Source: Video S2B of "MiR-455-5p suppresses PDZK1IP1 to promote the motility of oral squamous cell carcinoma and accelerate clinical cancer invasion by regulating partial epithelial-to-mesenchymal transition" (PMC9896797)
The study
The authors use human oral squamous cell carcinoma lines to ask whether a microRNA, miR-455-5p, and the gene PDZK1IP1 (which encodes the small membrane protein MAP17) affect cell migration, invasion and epithelial-to-mesenchymal transition.

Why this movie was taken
It is part of a comparison of cell movement in a 2.5D collagen-coated culture. It most likely shows SAS cells made to overexpress PDZK1IP1 by lentivirus; a companion movie shows SAS cells with control vector. The identification rests on file order, as the file has no descriptive caption and the frames do not name the cells or treatment. Single panel, greyscale transmitted-light time-lapse, with no fluorescent marker, so no colour reports a molecule. The printed clock runs from 0:00:13.8 to 17:40:16 (h:min:s); distinct images are about 5 min apart (estimated from the frame count), and each is repeated over several movie frames. Scale bar 100 µm.

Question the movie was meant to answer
How do these cells move over about 17.7 h, singly or in groups, how far, and do their contacts with neighbours change?

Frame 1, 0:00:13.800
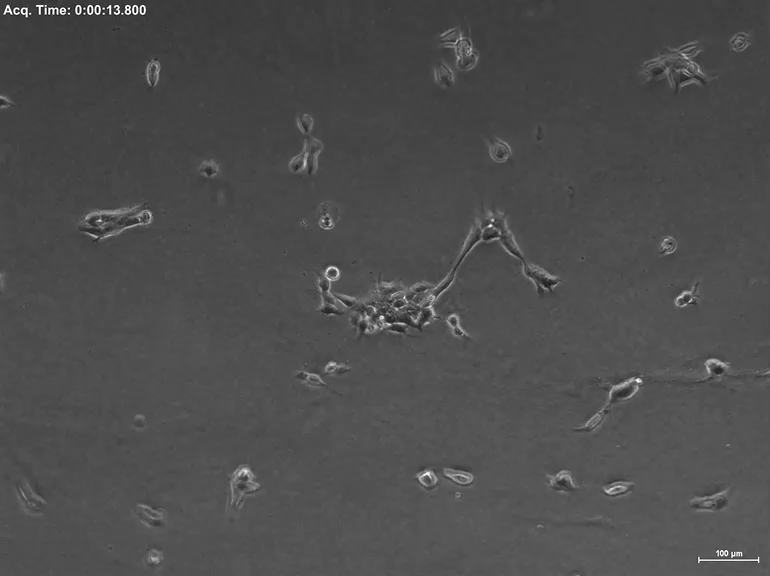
These are oral squamous carcinoma cells on collagen, most likely SAS cells overexpressing PDZK1IP1 (MAP17), although nothing in the frame identifies the line or reports the protein. In other work, such cells crawl by extending actin-driven protrusions, gripping collagen through integrins and pulling the body forward with actomyosin. Cadherin-based junctions oppose dispersal or let neighbours move together, and epithelial-to-mesenchymal transition usually loosens them. The movie asks how these cells balance traction on the matrix against adhesion to one another.

At the start, the population is sparse and mixed. Many cells are single, in pairs or in small groups, while one compact cluster, roughly 150 µm wide, holds many cells in close contact. From its edge, drawn-out cells form a bent chain through a small group at the apex to a spread cell at the far end, a path of about 300 µm. Its thin, straight limbs suggest tension between cells anchored at separate points, but one frame cannot show whether they are migrating outward, being pulled back or remaining attached after separating. Spiky or fanned edges on the apex group and end cell suggest protrusion onto collagen. Rounded, bright cells, such as the one beside the cluster, could be dividing, weakly attached or dying. Movement and contact stability remain to be tested.

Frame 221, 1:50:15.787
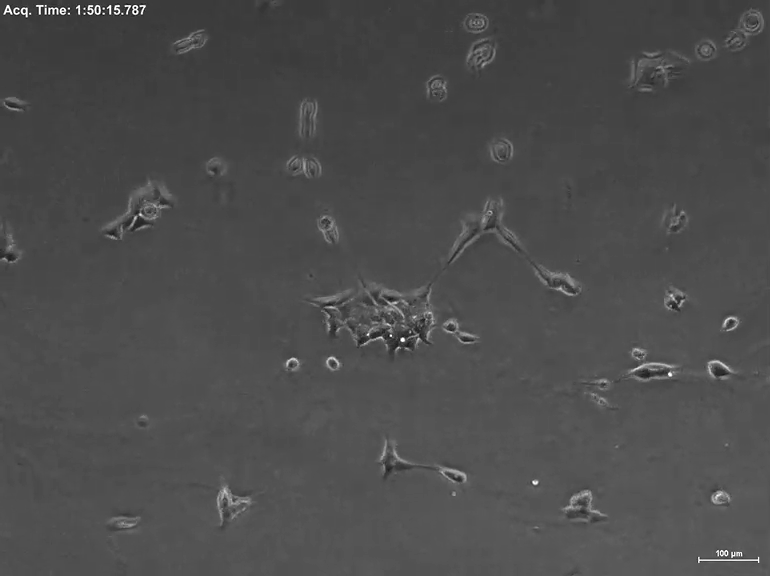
The cells are remodelling contacts in both directions, so early movement is neither simple scattering nor a single coherent sheet. The far cell of the chain advances roughly 35-40 µm while the apex group stays nearly in place, favouring outward traction over retraction. The limb to the main cluster thins to a fine strand, probably because adhesion there holds while its neighbours pull. The cluster remains cohesive, but its edge becomes more jagged, consistent with protrusion onto collagen.

Below it, two neighbours touch, separate to about 110 µm and end joined by a long, thin process. Another pair meets and stays together as a compact group, while the trio above the chain breaks into separate cells.

Some rounding is probably mitosis: the slender partner of the large spindle cell rounds by 15 min, appears as two bodies by 35 min and then re-spreads. The rounded cell beside the cluster also appears doubled at 15 min, but its fate is less certain.

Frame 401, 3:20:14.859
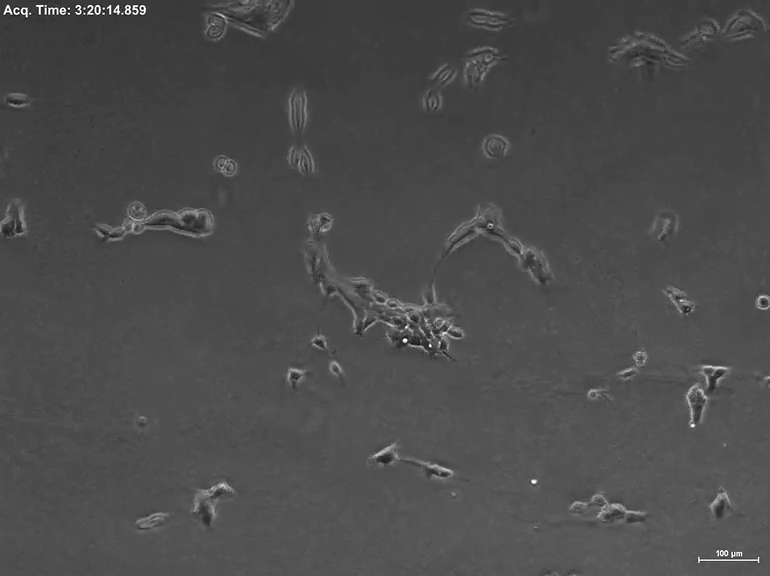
The main cluster is now sending out a multicellular arm while staying attached to its own cells, a sign of collective rather than single-cell movement. From about 2:35, cells on its free side draw out into a strand that extends by roughly 100 µm, ending beside the small pair beyond it. Spread cells at the tip probably pull on collagen while junctions transmit that force to followers. A gap opens behind them, then narrows, as the remaining cells round and pack together. The isolated group farther out likewise rearranges into a line with a broad, spread end facing the cluster.

The far cell of the bent chain draws back about 45 µm toward the apex, so its earlier outward advance was not sustained and tension within the chain now seems to win. Its strand to the cluster persists, as does the tethered pair below.

The round cell beneath the cluster divides: it appears as two bodies by 2:20, and the daughters separate and begin to spread by 3:20.

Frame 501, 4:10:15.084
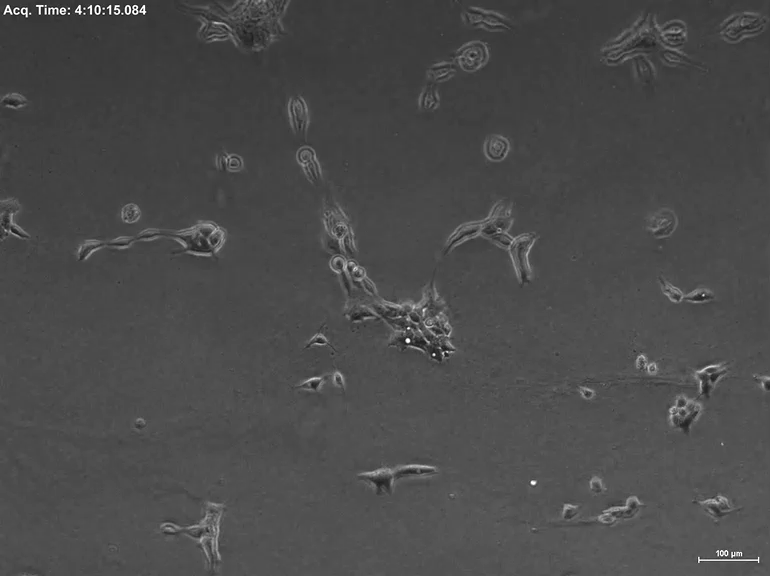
The main cluster's arm is now being reshaped under tension without breaking off. The bent strand straightens toward the elongated pair beyond its tip, and its side spur is drawn in, as expected if cells at both ends pull and junctions hold the middle. Between about 3:50 and 4:10, cells along the arm round up, and one now looks doubled. Mitosis within the arm is likely, though loss of grip on collagen could also round them, and re-spreading daughters would decide it.

The isolated group stretches from roughly 200 to 245 µm, its slender train advancing away from the cluster while its broad end compacts, so it pulls in both directions.

Contacts are also being regained. The tethered pair shortens its long process and meets again by about 4:00, suggesting the tether was a lasting, contractile adhesion. A slender cell joins the small group nearby. By contrast, the loose group on the far side sheds two small cells, so cohesion still varies among neighbours.

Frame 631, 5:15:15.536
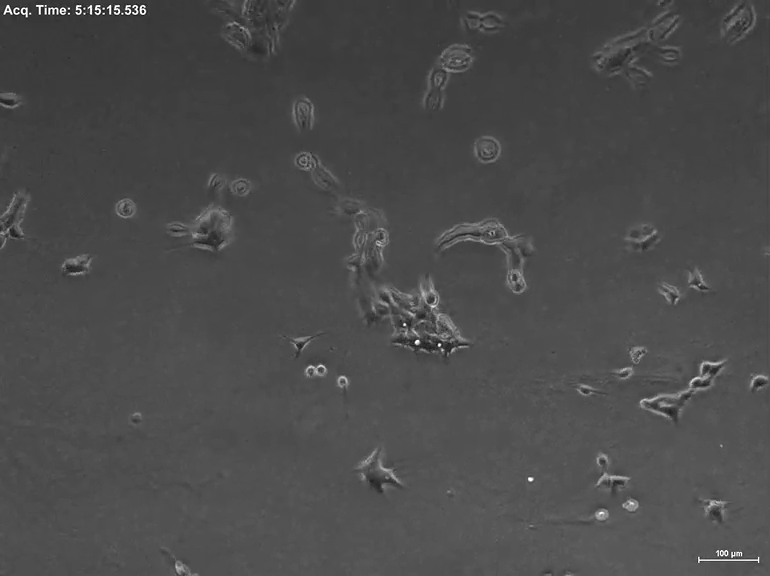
The cells are breaking and making contacts within the same hour, so cohesion depends on the local balance of pull and adhesion. The bent chain comes free of the main cluster: its long-lived strand is only a faint thread by 4:20-4:30 and gone by 4:40, leaving a gap of roughly 50 µm. No cell rounds up where it fails, so tension on a thin process probably sufficed. The isolated group's train also snaps by about 4:30: its leading cells compact into a separate body while the parent group draws together, leaving a gap of over 100 µm. This recoil suggests the train was under tension. Conversely, on the far side, a compact group elongates and joins its neighbour by about 4:40, making a chain that persists. The formerly tethered pair contracts into one star-shaped body.

The main cluster keeps its arm, but the arm loses its straightness and shortens as cells pack together, so tension there has probably eased. Most of its rounded cells elongate again by 4:40, favouring mitosis without proving it. The cluster's opposite edge pulls into spiky corners, probably new anchorage on collagen.

Division is clearer elsewhere: a rounded cell near the arm's tip doubles by 4:30, and a small cell beneath the cluster rounds, then becomes two by 5:15.

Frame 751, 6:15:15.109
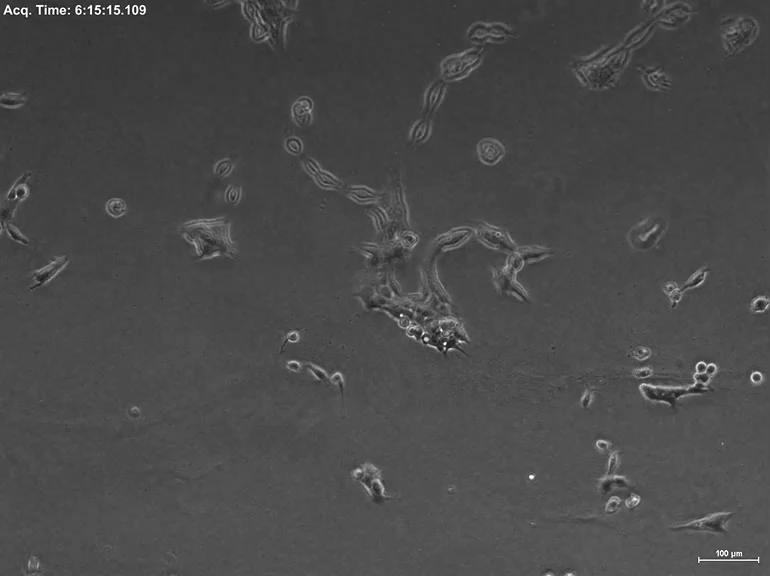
The main cluster is rebuilding its lost link to the bent chain while its existing arm stretches, so a failed contact between the same partners can re-form. Cells from its upper edge and the near end of the chain, now a curved train, close a gap of roughly 50 µm by about 5:40-5:55, then form a continuous strand by 6:15. Extension from both sides followed by persistent contact suggests protrusion, then new adhesion able to bear load. The train's opposite end spreads and splits into two branches, probably competing grips on collagen. The older arm draws into a file of spindle-shaped cells, but its rounded tip cell becomes separated.

Below the cluster, the doubled cell's two bodies separate and re-spread by 5:35, confirming division; with a neighbour they form a loose file. Two other rounded cells at lower right each double by 5:35. Cells rounding at one end of the right-hand chain stay attached and may be dividing. Rounded bodies along the main cluster's edge could be mitotic cells or blebs from stressed or dying ones.

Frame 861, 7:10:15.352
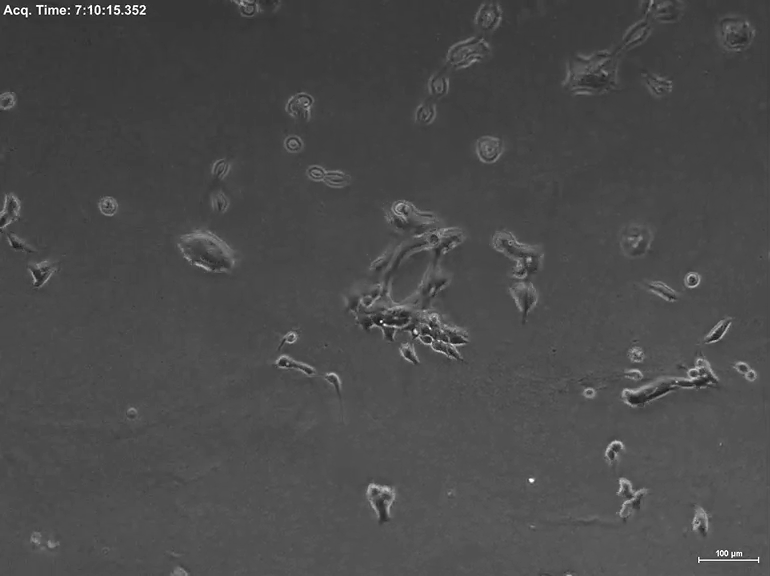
The main cluster gives up both long extensions and consolidates its core, so its network lasts only while cell-cell contacts withstand the pull. The older arm parts between about 6:30 and 6:50: its near cell rounds and is drawn back to the cluster, while an outer pair is left stranded. The joined train then snaps at its arch by 7:00. Its outer cells withdraw one branch, bunch up and sit roughly 50 µm away by 7:10. The bridge to the cluster holds and links with the cluster's upper cells, closing a ring around a cell-free space, so failure occurred at a contact farther out.

On the cluster's opposite edge, pointed cells project onto collagen and one is almost free, suggesting that local traction now competes with cohesion.

The right-hand chain's rounded end cells re-spread while attached, favouring mitosis over death. Nearby, a single round cell becomes two by about 6:40, probably dividing.

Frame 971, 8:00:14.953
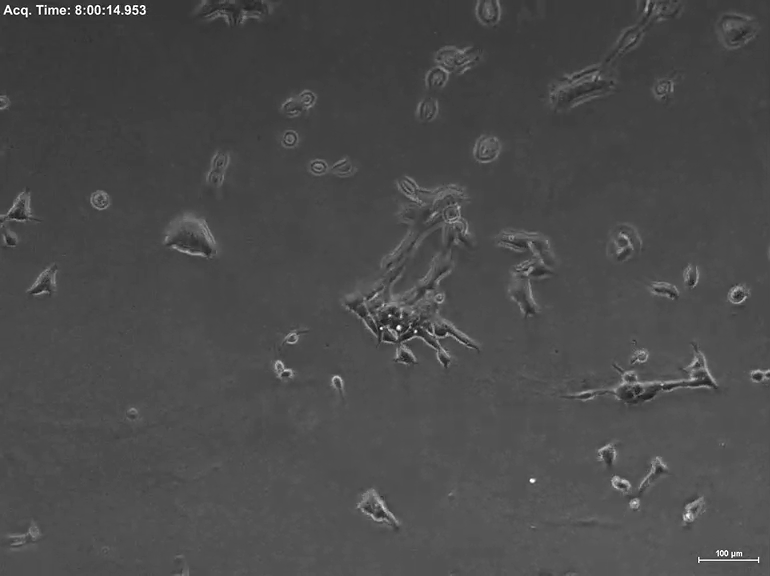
The main cluster keeps its new network and stretches it without breaking, so these contacts are bearing load for now. Its ring elongates as the upper end shifts roughly 35-40 µm outward and merges with the neighbouring cells there. At the opposite edge, cells draw into long points, and the nearly free cell remains attached. Traction at both ends probably stretches the ring. The stranded outer group does not rejoin.

The right-hand chain lengthens from about 160 to 255 µm, partly by recruitment: its end reaches a small round cell, which elongates as they join by 7:55. The pair above the large spread body also closes up. That body becomes fan-shaped and advances about 40 µm, curved edge first, suggesting a broad protrusive front and contractile rear.

Below the cluster, an elongated cell loses contact with its neighbour, rounds by 7:25 and appears doubled at 8:00, probably dividing. A rounded cell in the ring's upper end may also be mitotic, but has not visibly split.

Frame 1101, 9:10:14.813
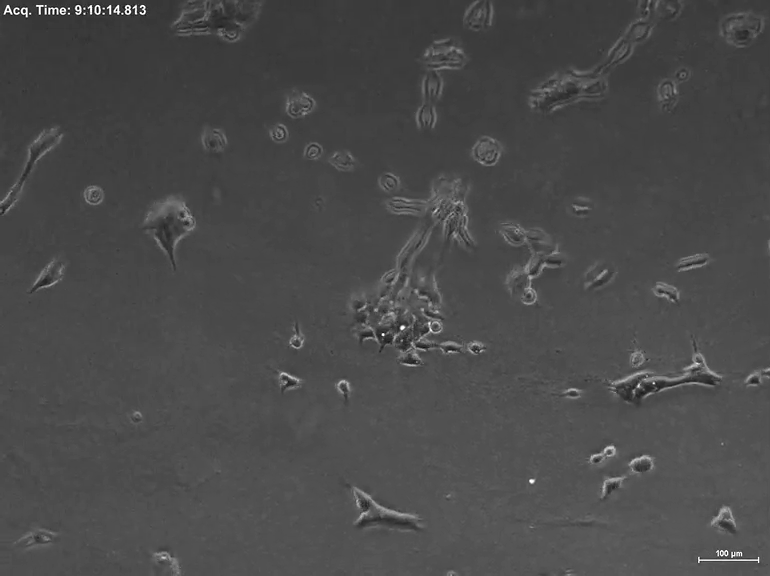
The main cluster loses one side of its ring and falls back on a single bridge, so contacts that bore load an hour ago fail one at a time. Between about 8:15 and 8:35 the limb nearer the right-hand cells parts from the ring's upper end and bunches into the core, leaving at most a faint strand, as expected if a tensioned junction gives way. The core then packs together and draws in most of its pointed edges, although one short file still reaches outward, ending in a rounded cell. A spindle cell at the upper end rounds and separates by 9:00.

The right-hand chain also sheds its slender end cell by 9:10, leaving a gap of roughly 50 µm, and the remaining body thickens.

The fan-shaped body moves about 40 µm farther and draws out a tail from 8:35, probably because rear adhesions release slowly. Below the chain, a compact body that two touching cells had formed by about 7:00 draws out and shows two rounded lobes by 9:05-9:10. Two cells partly re-separating is therefore more likely than a single cell dividing.

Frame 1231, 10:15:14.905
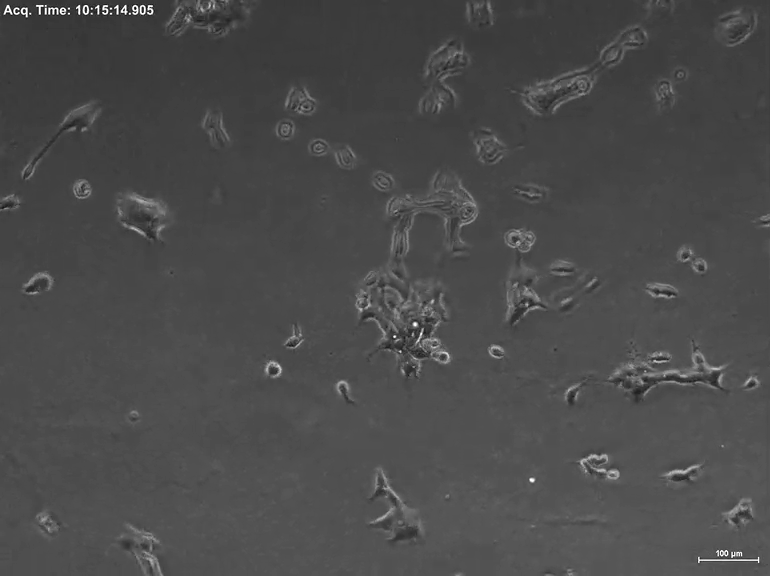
The main cluster keeps its single bridge but sheds a cell from its outward file, so cohesion and escape still coexist. The file's end cell separates by about 9:30-9:40 and moves roughly 30 µm farther out while its followers draw into the core, leaving a gap of about 70 µm. The cluster's upper end reshapes into an arch: one limb joins the core, and the other still hangs free.

The group to its right splits in a similar way. Its middle cells compact into a pointed, spread body, a side cell separates by 10:15, and only a thin strand leads to cells that rounded by 9:50. Those cells now form several clustered bodies, suggesting mitosis. An elongated cell farther out becomes two round bodies by 10:00-10:15, also probably by division.

Below the right-hand chain, the two joined bodies round fully and become three by 9:30 and four by 9:40, so both cells probably divide within minutes of each other. One daughter then joins a spread neighbour by 10:00. The chain itself regains contact through a thin process to a small neighbour. The fan-shaped body pulls in its tail by about 9:30 and shifts roughly 50 µm, supporting delayed release of rear adhesions.

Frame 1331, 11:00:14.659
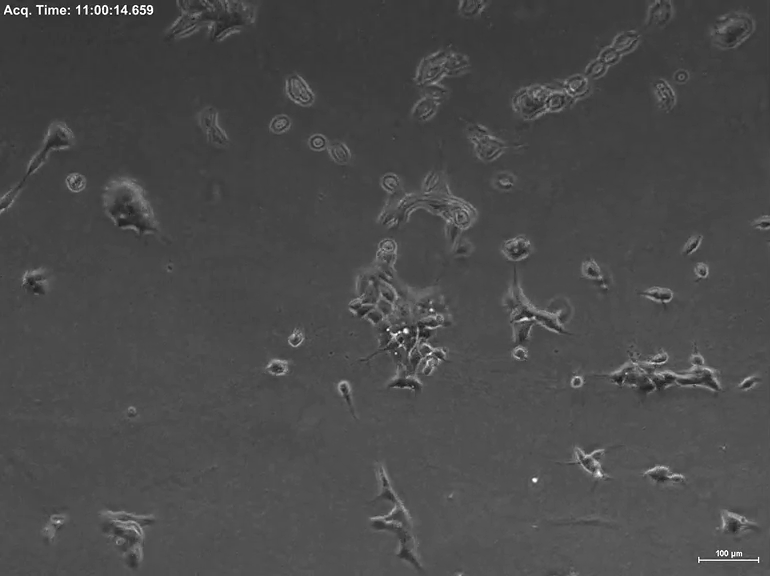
The main cluster loses its last bridge, so the network built over previous hours no longer links it to the arch. A narrow neck forms between arch and limb by 10:40-10:45, then parts by 10:55. The limb's cell rounds toward the core and the arch curves in, recoil that suggests a tensioned junction failed. That rounded cell looks doubled at 11:00, so mitosis may have weakened its grip, though its fate is open. The arch meanwhile touches a single cell beside it, and the core's lower edge spreads into a broad anchor.

The adjoining group stretches into a three-pointed star but keeps its strand to the rounded bodies, which compact together. The right-hand chain loses its small neighbour, which rounds.

At upper right, a spread body and its trailing cells become a string of rounded, still-touching cells. Stepwise doubling in the trail favours division; detachment from collagen could also contribute.

The probable daughters beyond the star separate and elongate, confirming that division. The fan-shaped body keeps advancing, front spiky and tail drawn out.

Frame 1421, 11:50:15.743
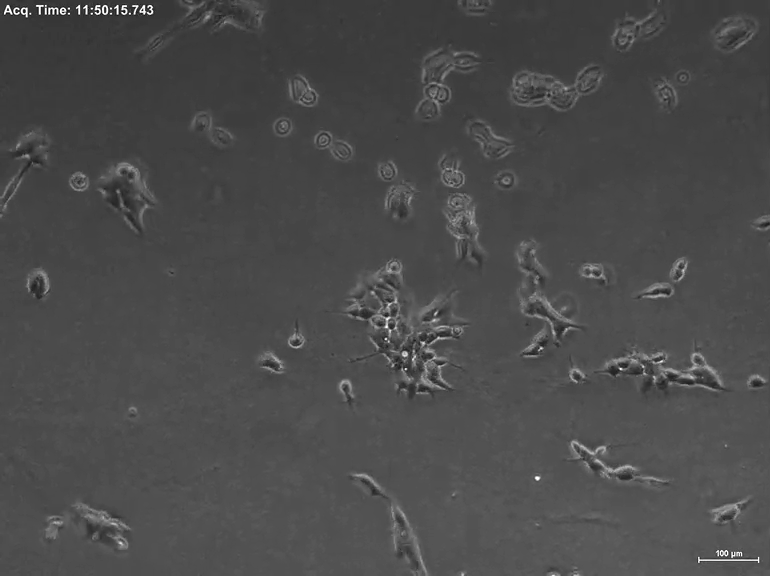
The arch now breaks apart where one of its cells rounds up, a sign that mitosis may help decide which contact fails. The arch sharpens into a peak by 11:20, a round cell appears at that peak by 11:25, and by 11:35 the left limb has separated and compacted while the right limb straightens into a file. The round cell is doubled by 11:50, so it is probably dividing; its loosened grip could have weakened a tensioned junction, though pull alone might suffice.

The main cluster's limb cell re-elongates toward the arch by 11:20, then draws back and rounds without clear daughters, which weakens the mitosis suggested earlier. The upper-right string also snaps by 11:35, leaving a gap of roughly 50 µm.

Contacts form elsewhere. The star's rounded bodies re-spread and merge with it, while two lower-right groups join into a chain by about 11:25 that persists. A round cell right of the star doubles by 11:35, and another above the arch by 11:40, probably both divisions.

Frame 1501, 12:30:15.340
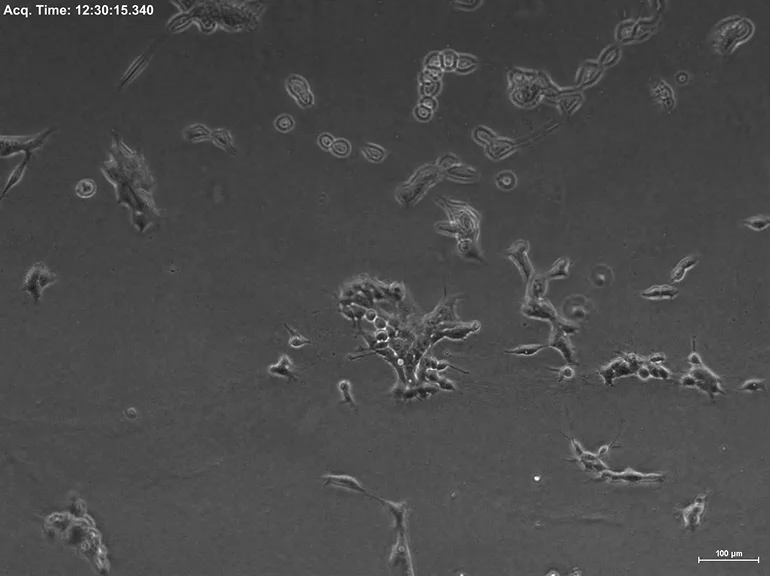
Recently divided cells are now re-attaching to neighbours, so mitosis here loosens contacts only temporarily and also changes which cells are joined. The doublet from the arch's former peak is clear of the file below it by 11:55. From 12:10 the arch's old left limb stretches toward it, the doublet elongates, and by 12:25-12:30 they meet, so the broken arch re-forms on that side while the file stays apart. Another round cell at the top of the file looks like two bodies by 11:55, then elongates within the file, possibly a second division.

The doubled cell beside the star re-elongates as one compact body, its daughters probably still together, and joins the star as a new arm by 12:30. A bright, out-of-focus spot left behind was there before the division, so it is not a daughter.

The snapped upper-right string is continuous again by 12:30, its rounded cells now drawn out, probably from renewed traction. The right-hand row of cells parts after 12:20, and a slender cell near the lower edge moves about 50 µm from its partner on a thin tether that holds.

The main cluster stays joined at its base but opens into two lobes, one compact and domed, the other reaching outward as a finger, probably because separate anchorages pull against shared junctions.

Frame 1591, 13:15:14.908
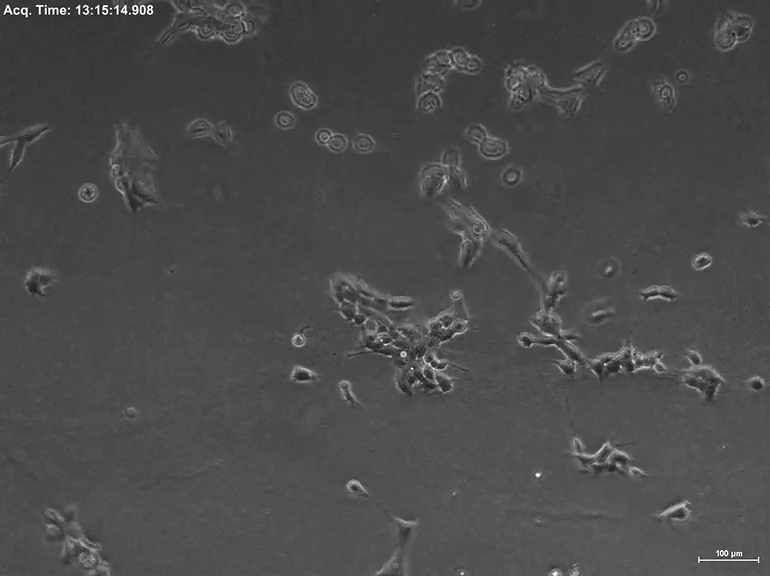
The star-shaped group to the right of the main cluster now links neighbours on two sides, showing how cells rebuild a long multicellular network by reaching outward from established contacts. Its upper arm lengthens from about 12:50 and by 13:15 meets the spread group above, probably by protrusion onto collagen while junctions behind it hold. At its lower end, the small round cell that the right-hand chain lost earlier re-spreads by 12:45-12:50 against the tip of the star's lower limb. That limb and the end of the right-hand row come together by 13:15, a chain of roughly 450 µm, although one frame of contact does not prove adhesion.

Elsewhere contraction dominates. The upper-right string parts again by about 13:00, so its repair was brief. The main cluster's reaching lobe shortens and its spiky edge draws in, leaving a round cell at its tip, while the domed lobe extends a new finger. The tethered cell near the lower edge shortens and rounds toward its partner, its thin tether apparently intact, which suggests the link still bears tension.

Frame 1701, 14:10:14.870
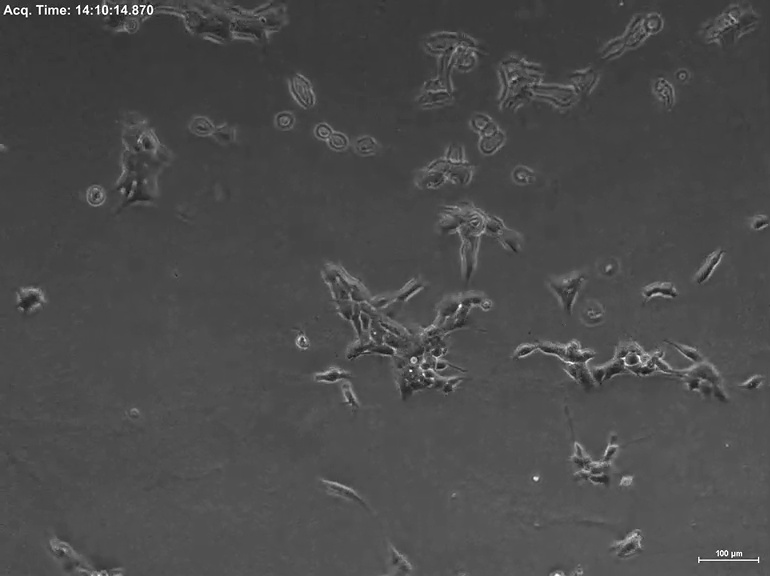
The star-shaped group gives up its new upward link but keeps its sideways one, so the long network lasts less than an hour as a whole. From about 13:30 the cell at the junction spreads into a triangle, while its connections above and below thin to strands. Both fail between about 13:55 and 14:10: the lower one is open by 14:00-14:05, and the upper one fades to fragments by 14:00 and is gone by 14:10. The cell is left alone with a gap of roughly 45 µm beneath it. Tension from both sides probably overcame these narrow contacts. The lower contact with the right-hand row looks open around 13:30 but is closed from 13:50, making lasting adhesion more likely there.

The main cluster now stretches outward: its left side draws into a long file and its right lobe bends toward the spread group's descending limb, stopping just short. This reverses its earlier contraction.

The tethered cell also re-elongates and moves away from its partner, so that link's pull is not always winning. The small group below the row draws into a branched shape and sheds one cell by 13:30. Nearby, a cell rounds into what look like two bodies by 13:25, possibly a division, and moves about 80 µm before spreading again.

